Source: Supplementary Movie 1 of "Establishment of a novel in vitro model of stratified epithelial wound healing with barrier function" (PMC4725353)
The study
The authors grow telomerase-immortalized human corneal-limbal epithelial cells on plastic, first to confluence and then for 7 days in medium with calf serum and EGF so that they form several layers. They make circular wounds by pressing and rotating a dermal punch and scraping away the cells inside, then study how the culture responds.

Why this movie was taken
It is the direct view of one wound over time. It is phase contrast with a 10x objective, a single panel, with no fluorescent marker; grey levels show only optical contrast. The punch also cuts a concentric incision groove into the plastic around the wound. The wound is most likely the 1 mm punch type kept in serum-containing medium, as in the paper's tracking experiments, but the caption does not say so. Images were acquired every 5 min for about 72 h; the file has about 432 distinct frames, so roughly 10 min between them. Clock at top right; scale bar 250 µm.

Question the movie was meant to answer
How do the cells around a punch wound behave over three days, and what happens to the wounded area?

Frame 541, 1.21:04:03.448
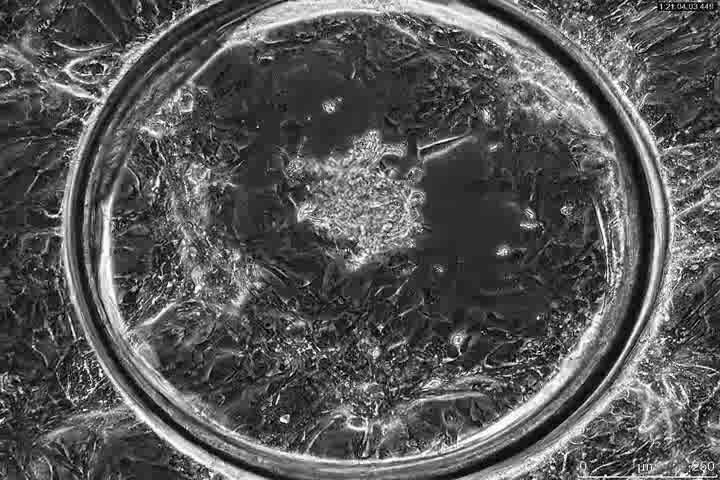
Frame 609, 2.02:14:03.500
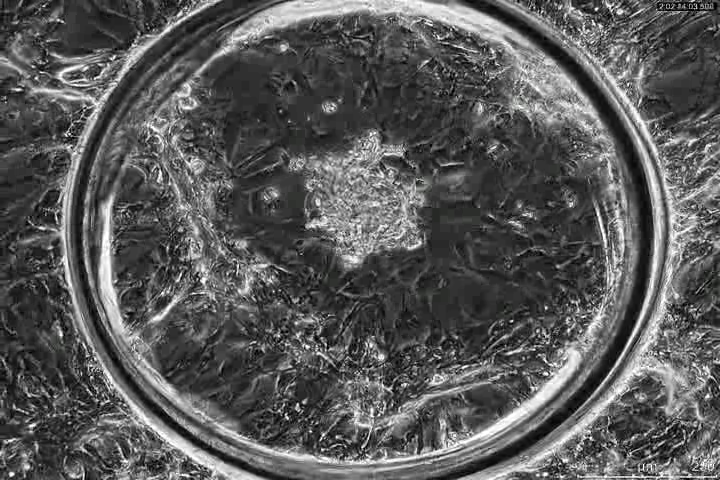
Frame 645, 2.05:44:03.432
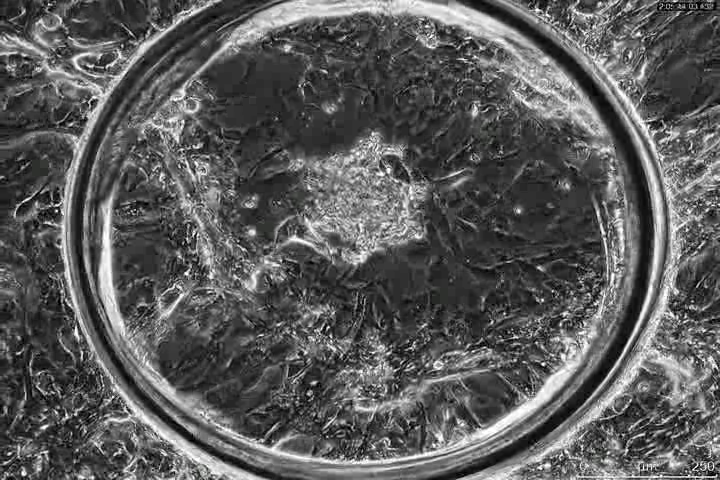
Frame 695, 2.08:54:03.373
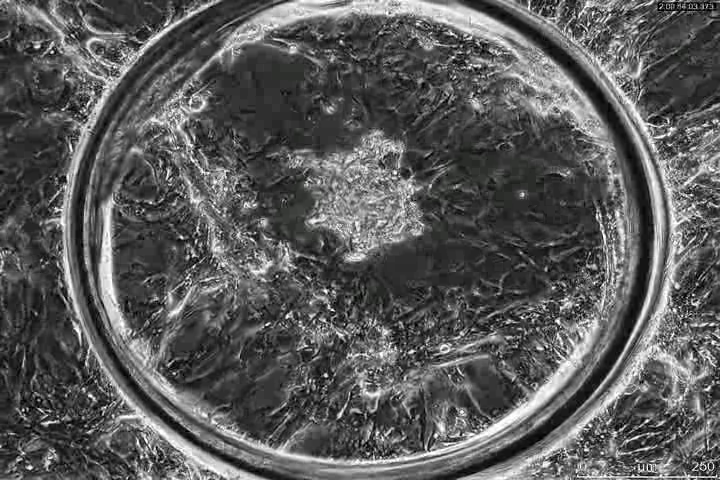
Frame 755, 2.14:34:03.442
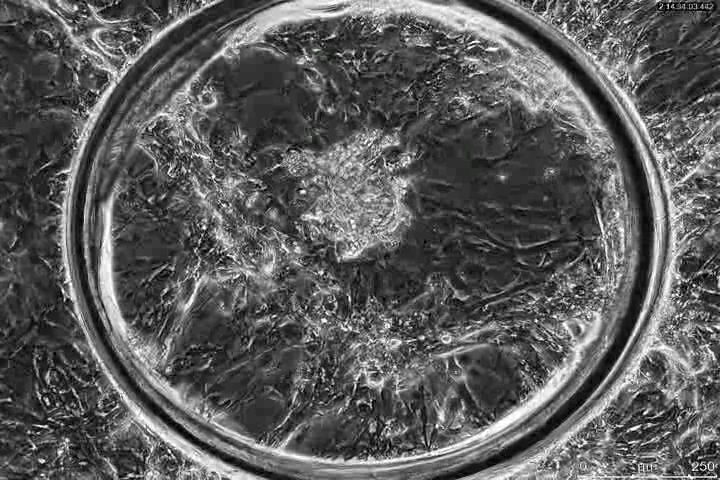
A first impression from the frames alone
The new sheet sorts itself into a branched network of thick strands separated by smooth, thin-looking domains. Seen: the broad left ridge narrows, a second strand sharpens toward the lower-left groove, and by about frame 739 they meet in a Y-shaped junction that also joins the dense zone beside the remnant. Dense ground between them becomes smooth with concave edges. The pattern lasts many hours, so it is not a brief fold. Inference: overlapping cells may gather under contractile tension into multilayer cables and leave flat cells between them, like tissue partly dewetting from plastic. That would be a route from a closed sheet to uneven layering, and not the uniform thickening expected of re-stratification. Folding of a crowded sheet is the main alternative.

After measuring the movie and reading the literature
Wound ridges look like a moving stratification front
In one healing wound, the bright ridge and smooth patches are real, but the ridge had been sliding in from the wound margin for more than a day before the stated start, and this movie cannot show whether pulling forces build it or how thick either region is.

What cannot be settled comes first. There is one movie, one wound and one main ridge. Height, tension, dye exclusion in this field and repetition were not testable, so the cause is open.

The first reader saw a real pattern: a bright ridge, a strand to the lower-left groove, a Y-shaped meeting and smooth, curved-edged patches that last to the end. Its stated start is wrong. Ridge streaks leave the groove at about frames 180-220, and the ridge and strand are visible by 301 and 345. All 23 tracers placed on the crest at frame 541 came from nearer the groove and moved further inward; 14 of 23 were still in the brightest local third at 795, against 4 of 46 controls. So the ridge travels, with partial turnover, and is not built from a closed sheet. The patches have been smoothing since about 321 and stay covered by cells.

Does tissue gather into the ridge? The evidence is mixed. In 0 of 12 speed profiles did tissue converge on it from both sides, but the full front-like profile appears in only 6 of 12. Across the whole tracked area dense ground kept its area better than thin ground (0.94 against 0.80). Leaving out the leading sheet reverses this: dense 0.91-0.93, thin 1.02-1.09, clear for 541-661 but not for 541-795. Thin tissue stretching behind a moving front would give the same difference. Ridge and strand lengthen and narrow; ridge narrowing is clear at one height only. Texture contrast does not rise until after the acquisition restart.

The source paper makes the ordinary reading likeliest. It tracks a stratification front behind the leading edge. Dye images show a stained ridge at that front, dye-excluding fields behind it, and a branched network around islands in unwounded culture. Crystal violet also shows dark lines around paler patches before healing. The two stains may disagree on thickness: dye exclusion suggests that smooth patches are well stratified, darker lines suggest more cell mass in the strands. Both come from other cultures.

I put the moving front plus pre-existing kind of patch borders at about 60%, contractile gathering at 20%, crowding at 15% and artefact at 5%. An earlier paper using stratified human corneal cultures also notes apical islands. What remains new is the time course of one ridge and one junction. Confocal height with rose bengal on the same field, and cutting a strand, would decide.

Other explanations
1. Contractile gathering into thicker strands (about 20%; raised). For: outside the leading sheet, dense minus thin area change in 541-661 is negative (block-bootstrap intervals -0.21 to -0.05, -0.20 to -0.05, -0.18 to -0.03 for three cut-offs); elongation with narrowing (ridge mid 1.30/0.72, strand 1.10/0.82); dark lines in Fig 2f. Against: interval includes zero for 541-795, one half-data repeat shows no difference at the widest of these cut-offs; 301-541, when the ridge formed, goes the other way (dense 0.98, thin 0.62-0.74); with the leading sheet included dense is 0.94 and thin 0.80; 0 of 12 profiles converge from both sides. Thin ground expanding behind an advancing front predicts the same area difference, so this test does not separate the two. Optical flow cannot separate layers. True dewetting to bare plastic is not seen: the patches keep cells.
2. Crowding or folding against the slower leading sheet and remnant (about 15%; may act together with the best explanation). For: one location between ridge and remnant has area ratio 0.31-0.36 (sparse vectors). Against: the ridge is clearly faster than tissue ahead in few profiles (strongest at row 190, 541-661: 2.2 against 0.2 um/h).
3. Imaging artefact as the whole cause (about 5%). Compression smooths weak contrast and the restart affects the last frames, but the pattern spans both jumps and moves coherently.

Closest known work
PMC4725353 (source, opened in full) is nearest: same cells, wound, stratification front and island pattern. Left as new: only the time course of one ridge and one Y-junction in one wound.
PMC3747151 (opened at matching passages): stratified cultures of human corneal cells are known to contain apical islands of undifferentiated and differentiated cells; no wound, no movement.
PMC7283219 (opened at matching passages): limbal sheets thicken with jamming; no network.
PMC10019763 (opened at matching passages): bilayers form at stationary orientation defects in myoblasts and RPE1 cells; not tested here.
PMC6834294 (abstract only): contractile cells tear Matrigel into networks; needs a soft gel.

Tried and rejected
Rejected: onset at 541; patches as bare plastic; whole-sheet rise in texture contrast before the restart.
Withdrawn from my first draft: that dense ground never loses area more than thin ground. It depends on including the leading sheet.
Not supported as a general rule: the front-like speed profile, 6 of 12.
Uninformative: outside corners as a texture control, though bright strands beside smoother patches are visible there.
Method checks: imposed shift of 1.5, 3.0 px recovered. First registration script failed and was replaced.

